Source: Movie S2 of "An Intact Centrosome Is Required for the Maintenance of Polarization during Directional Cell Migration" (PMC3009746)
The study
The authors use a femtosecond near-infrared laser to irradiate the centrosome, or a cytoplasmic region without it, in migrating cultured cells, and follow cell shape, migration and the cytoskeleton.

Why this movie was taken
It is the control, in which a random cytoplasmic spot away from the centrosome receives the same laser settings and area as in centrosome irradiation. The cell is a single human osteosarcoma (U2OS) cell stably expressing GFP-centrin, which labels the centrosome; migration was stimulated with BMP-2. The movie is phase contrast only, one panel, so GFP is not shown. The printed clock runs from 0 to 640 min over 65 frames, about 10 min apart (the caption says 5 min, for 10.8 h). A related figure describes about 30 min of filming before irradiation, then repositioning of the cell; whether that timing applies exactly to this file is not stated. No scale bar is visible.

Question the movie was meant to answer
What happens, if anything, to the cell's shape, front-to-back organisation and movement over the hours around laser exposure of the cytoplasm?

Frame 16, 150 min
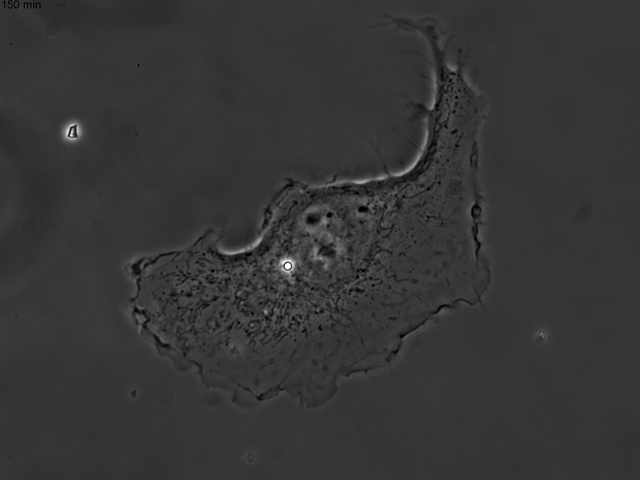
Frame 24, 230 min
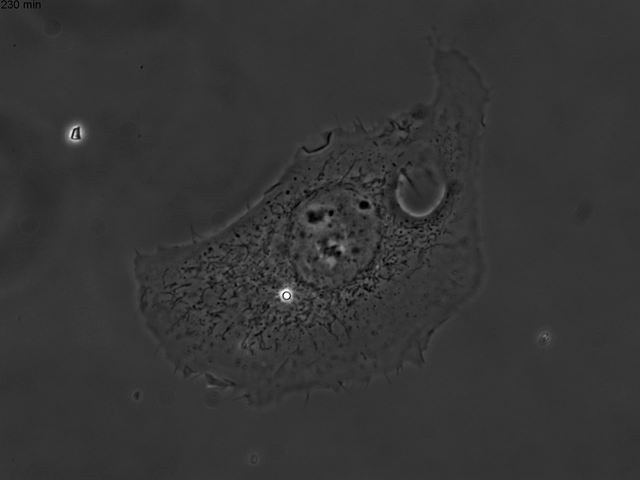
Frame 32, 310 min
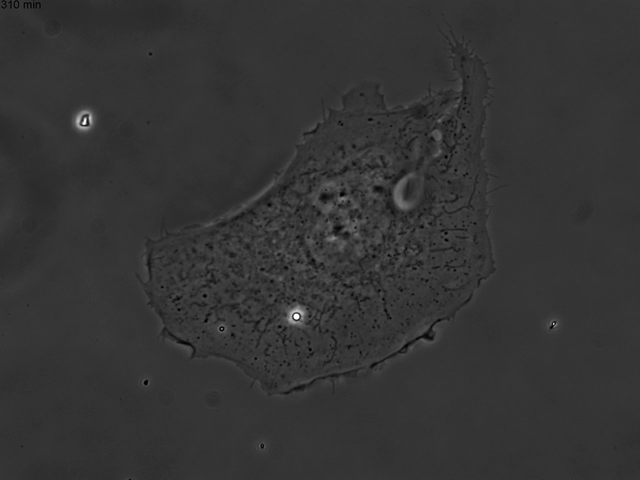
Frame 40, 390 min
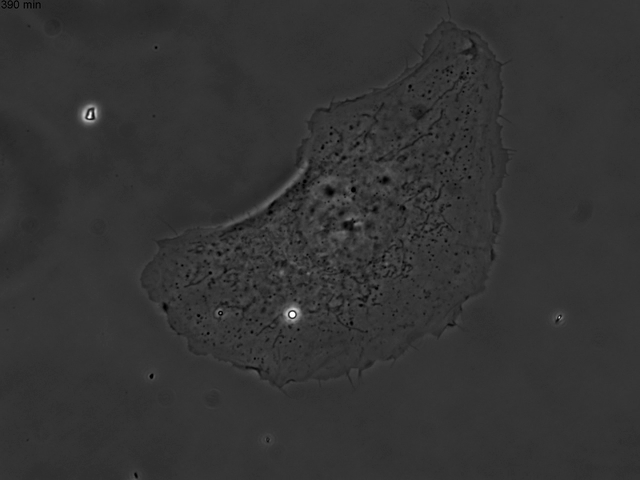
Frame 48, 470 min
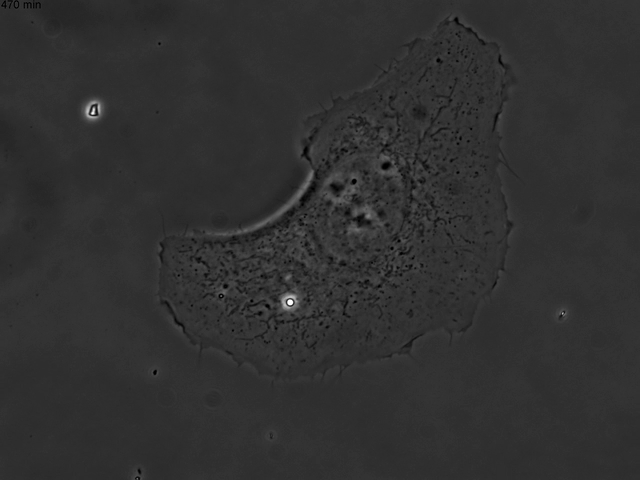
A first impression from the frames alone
The tensioned rear turns into lamella repeatedly, and always beside the nucleus. Seen: the smooth, bright-rimmed rear sweeps in until it nearly touches the nuclear outline (130-150 min). A small fold then appears at that contact, and by 160 min a broad lamella caps the nucleus. A smaller fold breaks out at the nucleus-side end of the rebuilt arc at 470 min, and another spiky lamella erupts beside the nucleus at about 590-600 min. The rest of the bright edge stays smooth longer. Known: RhoA and Rac inhibit each other, so a contractile edge can flip to protrusion. Guess: the nucleus may act as an obstacle that stalls the inward-moving edge, locally lowers contraction or frees membrane, and so limits how far a rear can deepen. Alternatively, this is simply the midpoint of the free edge, where tension or adhesion fails first. The location bias is not explained by the background.

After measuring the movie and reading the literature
Retracting cell rear turns protrusive, often near nucleus
In one control cell the smooth retracting back edge turned into spreading membrane several times, often beside the nucleus but also clearly far from it, so the movie does not show that the nucleus sets where this happens.

The claim tested is that a crawling U2OS cell's retracting rear flips to lamella always beside the nucleus. It fails: 3 of 4 onsets that I judged independent are near the nucleus and 1 is far, in one cell. The decisive tests, many unirradiated cells and cells without a nucleus, cannot be run on these files.

The reversals themselves are real. At frame 16 a dark fold breaks the smooth bright arc beside the nucleus, and one frame later a wide lamella caps the nucleus. Smaller events follow at frame 48, at the nucleus-side end of the rebuilt arc, and at frames 59-60 beside the nucleus. But at frames 52-55 a broad lamella rolls over the far tip, 80-135 px from the nucleus, and the tip spreads again at frames 64-65.

Averaged over the movie, reversals do favour the nucleus: 37% of reversing rim lies within 15 px, against 14% for reversals slid at random along the same rim (p=0.001-0.004). Leaving out the two main episodes removes the excess (p=0.24).

Contact alone is not enough. The rim lay within 15 px in 22 analysed frames and reversed nearby in 6; it touched the nuclear region through frames 7-14 before anything happened. In Movie S1 the outgrowth starts at a tail corner and the arc along the nucleus survives longest. That cell had lost its centrosome, so it is an imperfect control. In Fig S1 A-C another control cell keeps a bright rear against its nucleus in three snapshots. The midpoint alternative also fails.

The simplest account is ordinary switching of a retracting rear to protrusion at several places. Half of the detected segments, 7 of 14, begin at an end of the arc, where lamella already exists; half do not. The nucleus is often nearby because it normally sits at the rear. The switch from contraction to protrusion is seen; its cause is untested, since only phase contrast was recorded, and a laser effect cannot be fully excluded without an unirradiated cell.

The paper already plots the main event: in its kymograph of this movie the rear climbs to the nucleus, then flips into a ruffling lamella; the text says only that the cell changes shape while keeping polarity. The kymograph fits 5 min per frame, so the printed clock probably doubles real durations. Protrusions at sites that had just retracted have been counted in keratinocytes, where Cdc42 suppresses them, and GTPase waves reaching the rear have been modelled. What remains new is a weak location bias in one cell.

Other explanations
1. Nucleus as an obstacle that triggers reversal (first reader's guess). Needs cytoplasts or many cells; cannot be run here. FOR: two within-arc episodes beside the nucleus; shift test p=0.001-0.004. AGAINST: 16 of 22 contact frames without nearby reversal, including frames 7-14; far-tip reversals; opposite order in S1 (1 of 1); Fig S1 A-C, a control cell with its bright rear along the nucleus in 3 of 3 snapshots. About 15%.

2. Midpoint of the free edge fails first. AGAINST: the four onsets lie at arc fractions 0.67-0.78, 0.02-0.13, 0.75-0.97 and 0.27-0.40. About 3%.

3. Local kink or retraction-fibre anchorage seeds the fold. FOR: kinks with spikes on the rim in frames 14-15 near where the fold appears. AGAINST: similar spikes elsewhere do not erupt. Not tested quantitatively. About 8%.

4. Laser effect. Fig S1E, captioned as immediately after irradiation, resembles frames 6-7, so all reversals follow it; no unirradiated cell was filmed to exclude this. AGAINST: reversals recur for hours. About 3%.

5. Artefact. Excluded for the main event: it is sharp over many frames and visible in the paper's kymograph. About 1%.

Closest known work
Nearest: PMC10881163 (opened, passages). Keratinocyte phase-contrast movies; 'ectopic back-protrusions' counted wherever a lamellum or protrusion appears at a site that retracted in the previous frame; frequent after Cdc42 depletion, often changing direction. Same: the class of event. Differs: cell type and perturbation; nothing about the nucleus in the passages read. What is left as new: only a weak, unreplicated nuclear location bias in one U2OS cell.

PMC7380942 (opened, passages): RhoA-ROCK keeps the rear contractile until GTPase waves from the front reach it. Same: a possible mechanism for intermittent rear switching. Differs: no nucleus-placed lamella in the passages read.

PMC7463699 (opened, passages): FAK-depleted spreading fibroblasts fail to stabilise a non-protruding rear. Same: rear quiescence is regulated. Differs: protrusion at cell poles.

PMC12341899 and PMC7500557 (not opened; abstract openings only): enucleated cells; leads only.

No paper on nucleus-placed rear reversal was found in eight searches, which cover titles and abstracts only.

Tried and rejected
A first rim detector included front edges and protrusion outlines; its distance table is not relied on, and a stricter rim was used in checks. Pooled per-pixel comparison was replaced by shifted-rim and event-level tests because neighbouring pixels are not independent. Counting all 14 segments as independent (p=0.001) was rejected because several continue one event. My earlier statement that most segments lie at arc ends was wrong: it is 7 of 14. Midpoint idea tested and rejected. S1 measured; the detector is noisy there and also picks up perinuclear texture. Movie S3 untestable.

